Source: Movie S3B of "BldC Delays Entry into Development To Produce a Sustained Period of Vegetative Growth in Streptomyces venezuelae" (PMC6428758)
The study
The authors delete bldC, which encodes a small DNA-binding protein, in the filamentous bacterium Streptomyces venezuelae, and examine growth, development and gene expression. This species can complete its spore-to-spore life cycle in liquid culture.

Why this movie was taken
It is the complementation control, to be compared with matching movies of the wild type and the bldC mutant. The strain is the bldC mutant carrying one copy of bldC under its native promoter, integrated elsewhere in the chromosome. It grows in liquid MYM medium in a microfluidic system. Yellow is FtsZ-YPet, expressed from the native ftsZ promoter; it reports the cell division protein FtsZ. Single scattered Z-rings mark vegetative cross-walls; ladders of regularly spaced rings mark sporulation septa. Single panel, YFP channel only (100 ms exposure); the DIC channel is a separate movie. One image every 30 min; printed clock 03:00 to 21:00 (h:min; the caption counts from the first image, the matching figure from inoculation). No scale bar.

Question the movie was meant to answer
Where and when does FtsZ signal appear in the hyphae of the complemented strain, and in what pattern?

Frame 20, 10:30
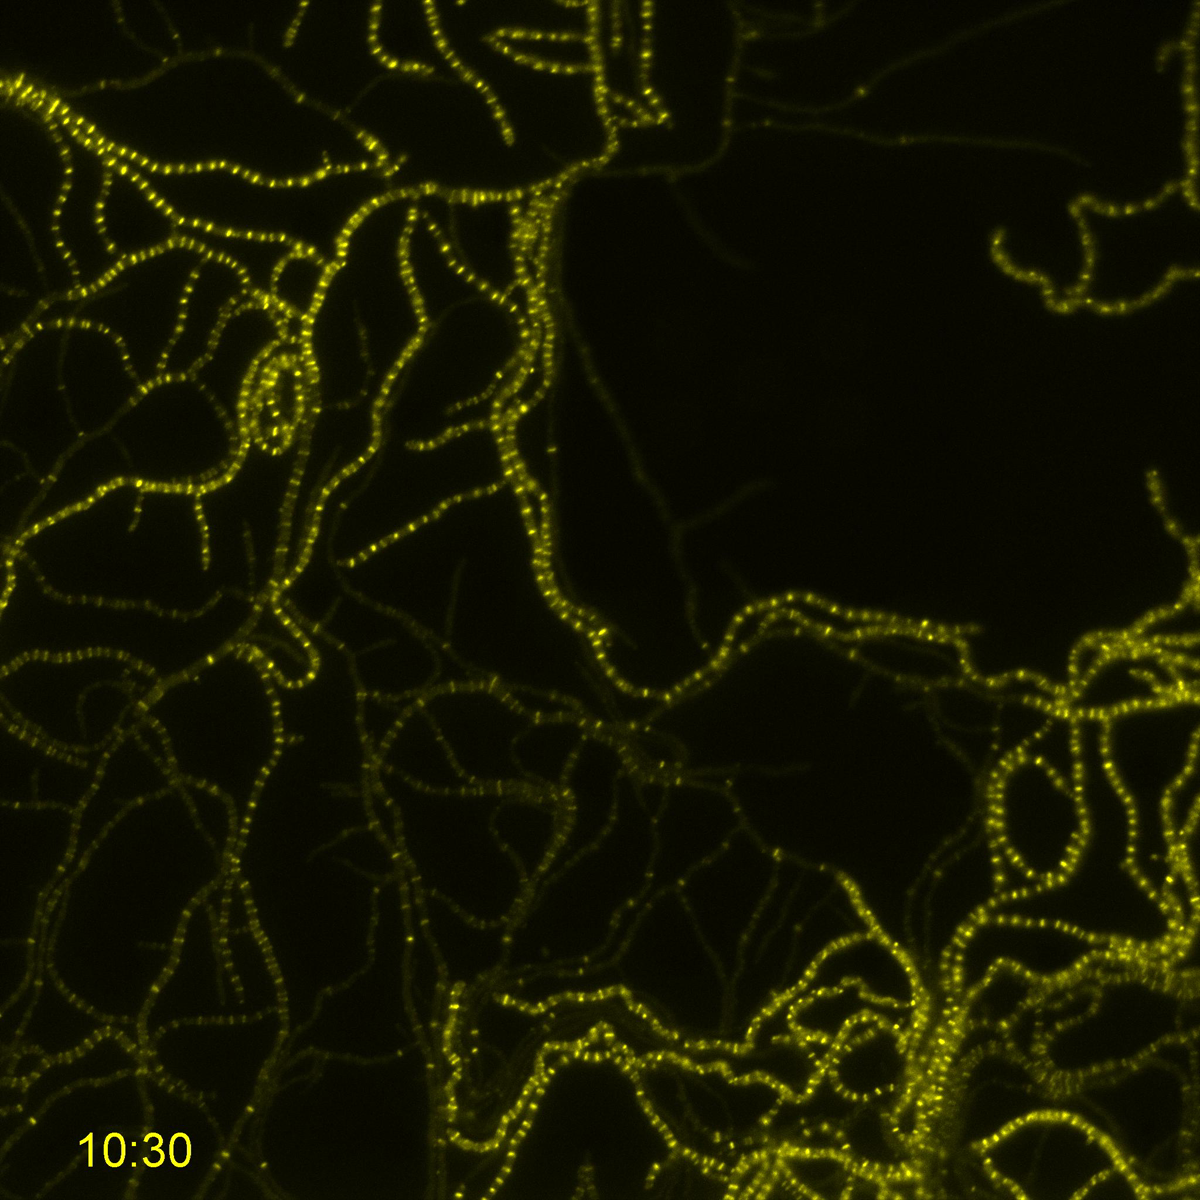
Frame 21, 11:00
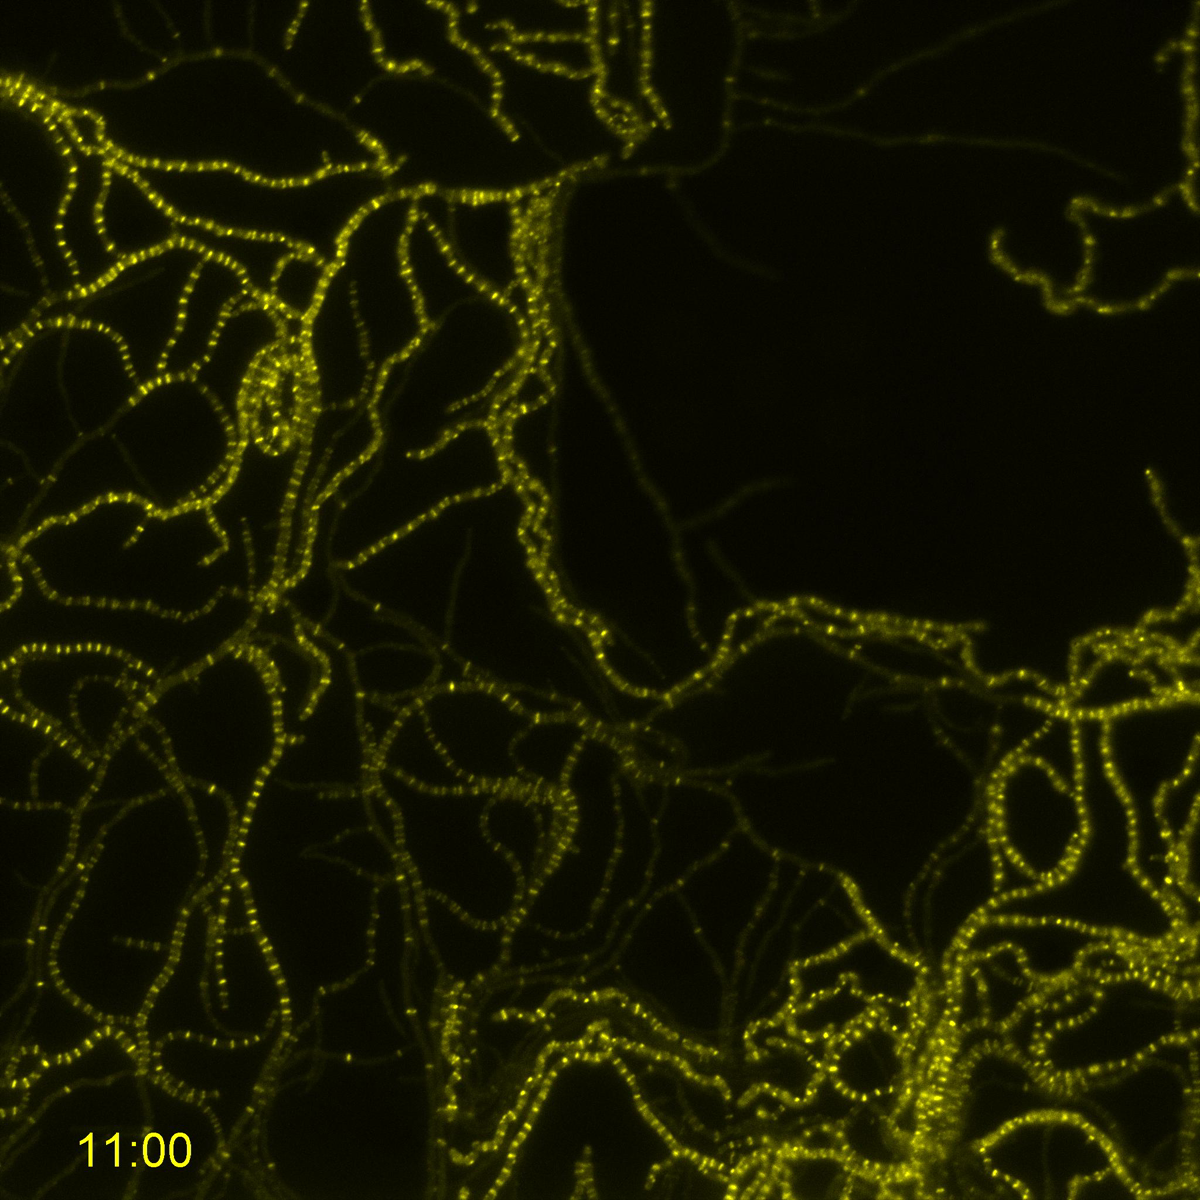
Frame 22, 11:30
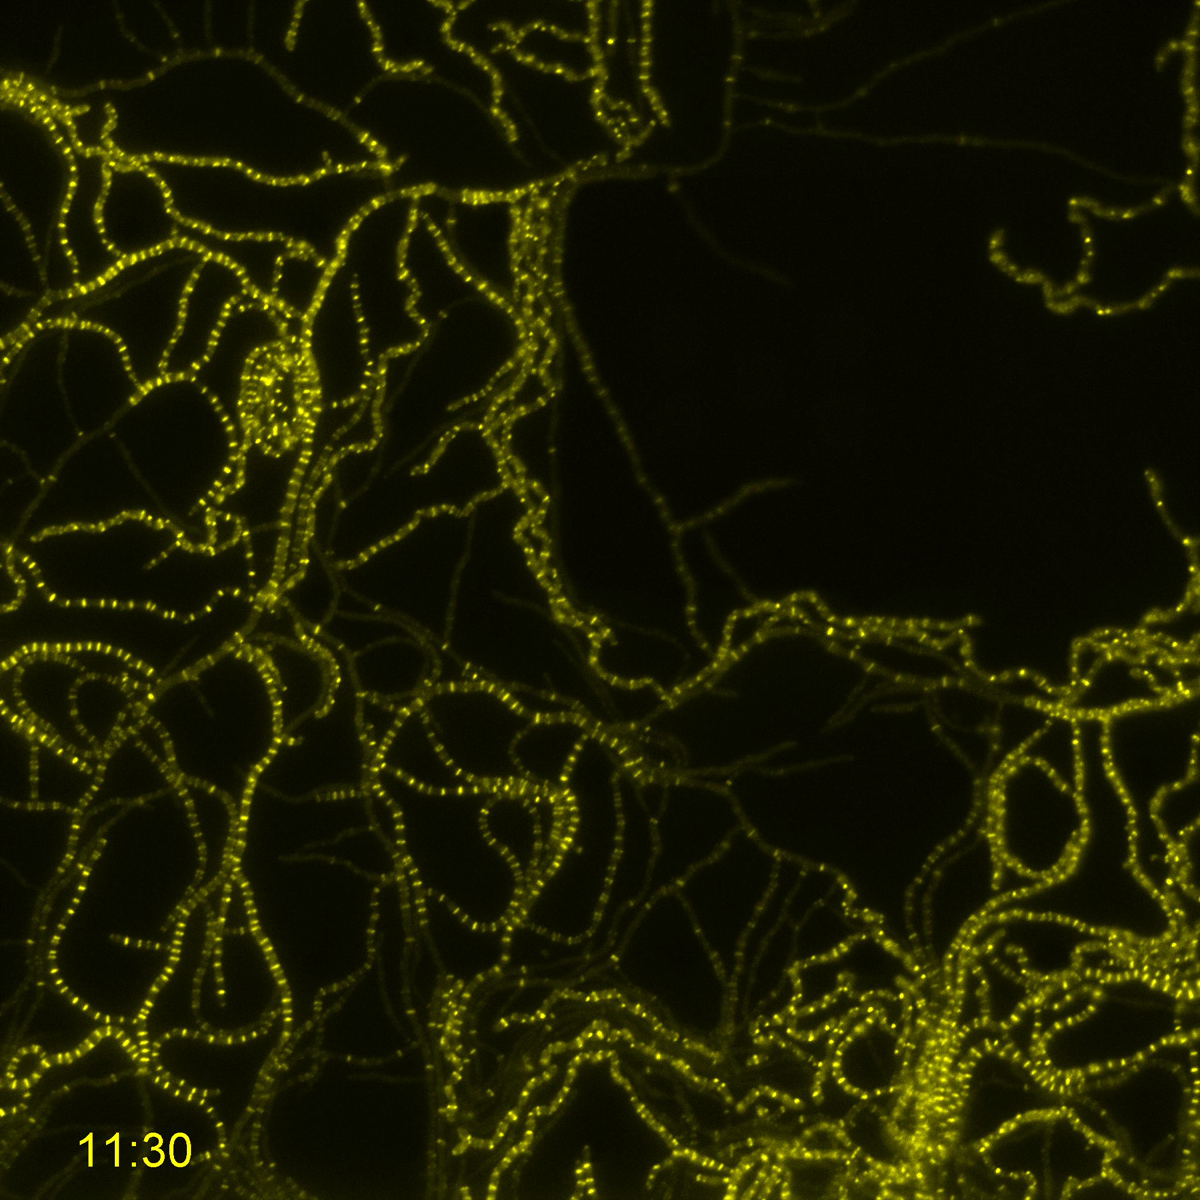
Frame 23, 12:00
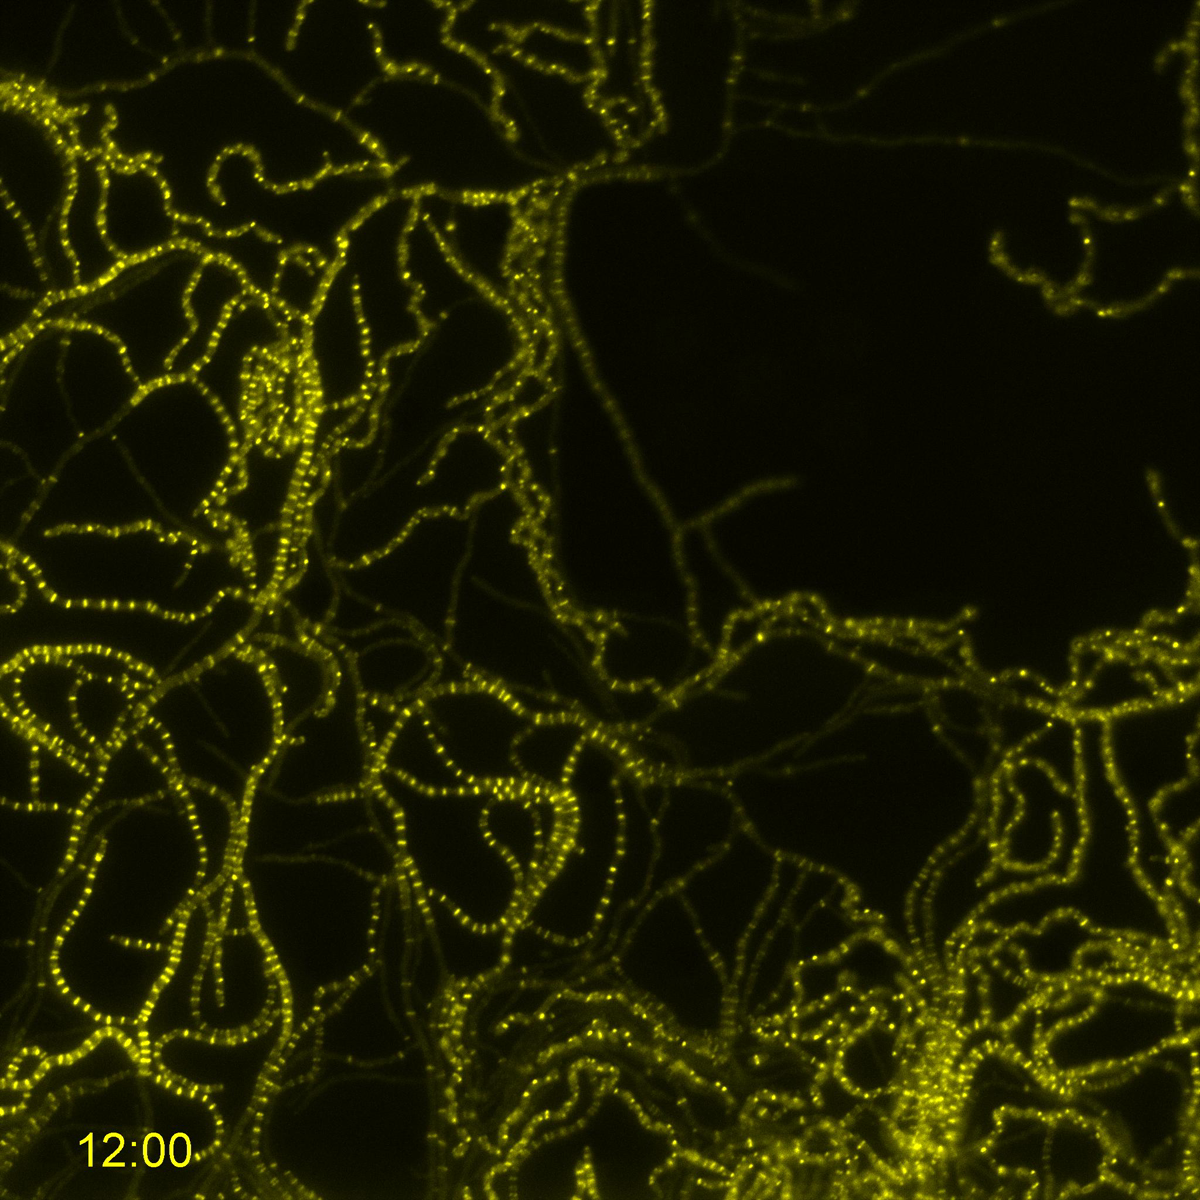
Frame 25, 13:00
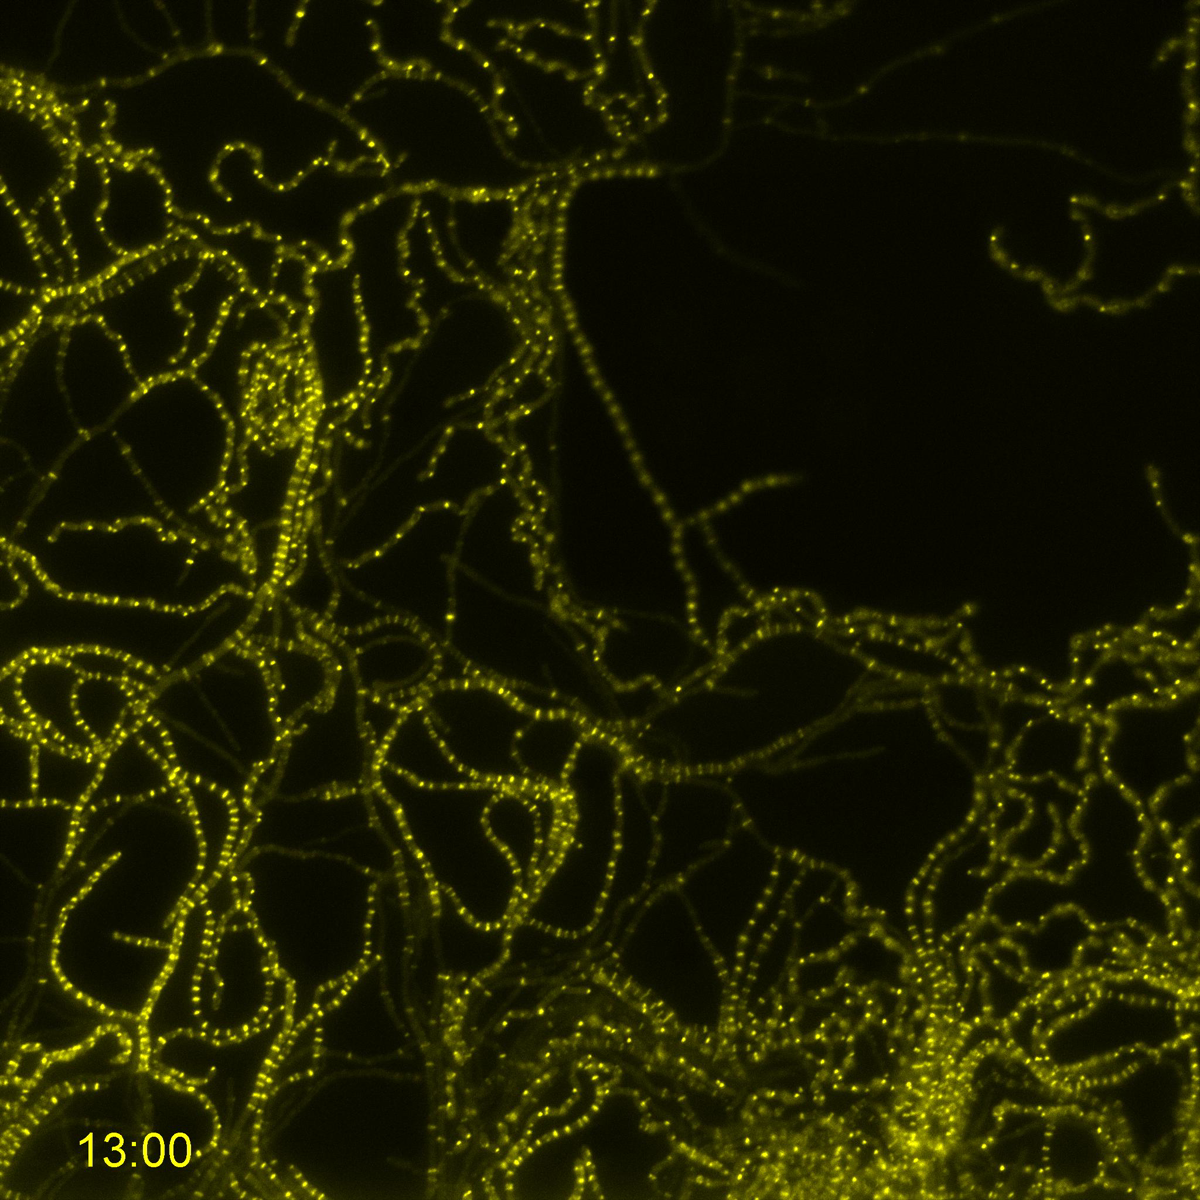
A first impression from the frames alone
Septa may close in alternation, leaving rods with one unfinished septum inside. As bands shrink to dots, many remaining dots lie inside rods and not at the open joints, according to the notes' comparison with DIC. The simplest geometry that gives this is preferential closure of every second septum, which leaves two-spore units with an FtsZ dot near the middle. The dots in wavy chains look sparser than the bands did, but spacing was not measured. Alternatives are random closure order, or FtsZ released from closed septa gathering anew at mid-compartment.

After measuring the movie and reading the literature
No sign that spore walls close alternately
In two sporulating Streptomyces filaments followed into spore chains, 20 of 21 FtsZ bands became joints between neighbouring rods, so the leftover dots inside rods are not explained by every second wall staying open.

The decisive test of closure order, a membrane dye imaged every minute or so, cannot be done with these 30-minute frames. What can be tested is the predicted result: rods two band-spacings long with an unfinished wall in the middle.

When a Streptomyces hypha sporulates it lays down a ladder of FtsZ bands, each of which should build one wall between two spores. The first reader saw bands shrink to dots, some inside rods and not at joints, and proposed that every second wall closes first. The dots are real: the paired DIC and YFP movies share one clock and the dots overlay within the hyphae.

I straightened two isolated chains before and after they broke into rods. In the curled branch 12 of 12 scored bands became joints, and rods averaged 14.9 px against a band spacing of 14.2 px. In the second chain 8 of 9 did; the exception kept its dot inside the longest rod, still weakly visible at the end. That is 20 of 21, where alternation predicts about half. In the curled branch the first visible joints were a consecutive distal run. Matching was by eye and unblinded.

Some measurements lean the other way. Rods in the second chain are 1.26 spacings long. An early-bending chain has rods of about 18 px against a spacing of 14-15 px, including one long rod that later splits, though a neighbour contaminates the trace. In the wild type, one chain also shows joints at consecutive bands by eye, but foci are missing near 4 of 14 bands at frame 26, and the first two of these are alternate sites. Random loss leaves no adjacent missing pair with probability 0.33, so this is not evidence of alternation, but a brief alternating order is not excluded.

What are the interior dots? In the curled branch at frame 26, 11 dots are shared among 12 rods more evenly than chance (P about 0.015), and nine sit 3-4 px from a joint. One mid-rod dot lies where there was no band at frame 20. I infer, without a test, that leftover FtsZ often ends as about one focus per rod, while a minority of dots mark lagging or failed walls. This rests on one chain.

The source paper shows this field in FIG 3C and says only that sporulation rings constrict to give spore chains; Text S1 gives the imaging settings. The nearest paper I opened, on SepX, reports wild-type rings constricting and then disassembling after about 2 h, which fits the ordinary reading. Stable alternation is not supported in the chains measured.

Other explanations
1. Alternate closure with two-spore rods: predicts about half of the bands interior; found 1 of 21. For: chain U's early longer rods, wild-type dots missing at bands 2 and 4. A brief alternating order (<30 min) is not excluded; about 10%.
2. Random or regional closure with single lagging sites: fits chain B's retained dot (1 of 9), chain U's long rod, and the distal run in chain A; about 75%.
3. FtsZ released from closed septa regathers in the compartment: one clear case, chain A mid-rod dot, plus even sharing of dots; about 50%, untested.
4. Dot pairs flanking a joint are halves of one closed ring: fits chain A dots at 74 and 80 px around the joint at 76; likely for some.
5. Registration or focus error of 1-3 px: would blur 'at joint' against 'just inside' (9 of 11 dots are only 3-4 px away); offset was judged by overlay, not measured. It cannot create the band-joint match. About 20% that it matters for the near-end offsets.

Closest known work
Nearest: PMC8748795 (opened, passages): S. venezuelae FtsZ-YPet kymographs of straightened hyphae with terminal DIC; wild-type rings mature, constrict and disassemble after about 2 h. Same reporter and approach; the passages read do not mention alternation or foci left inside spores.
PMC7968930 (opened, passages): wild-type kymographs of regular rings, constriction, then disassembly and loss of defined signal; same picture, residual foci not described in passages read.
PMC2625393 (opened, passages): S. coelicolor multiple FtsZ foci before ring completion, at septal planes; earlier stage.
PMC5701809 (opened, no matching passage). PMC4852450 seen as abstract only.
Left as new: at most the near-one residual focus per rod, from one chain.

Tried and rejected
Chain A traced with coarse waypoints left the hypha, redone. Chain F (lower left) traced off-axis, not counted. Chain U contaminated by a neighbour, used only qualitatively. Chain C2 and the wavy chain below the coil, one of the reader's own examples, were viewed but bands could not be matched to joints. The wild-type chain was not fitted numerically. YFP-DIC offset was not measured. Closure order could not be tested at 30-min sampling.

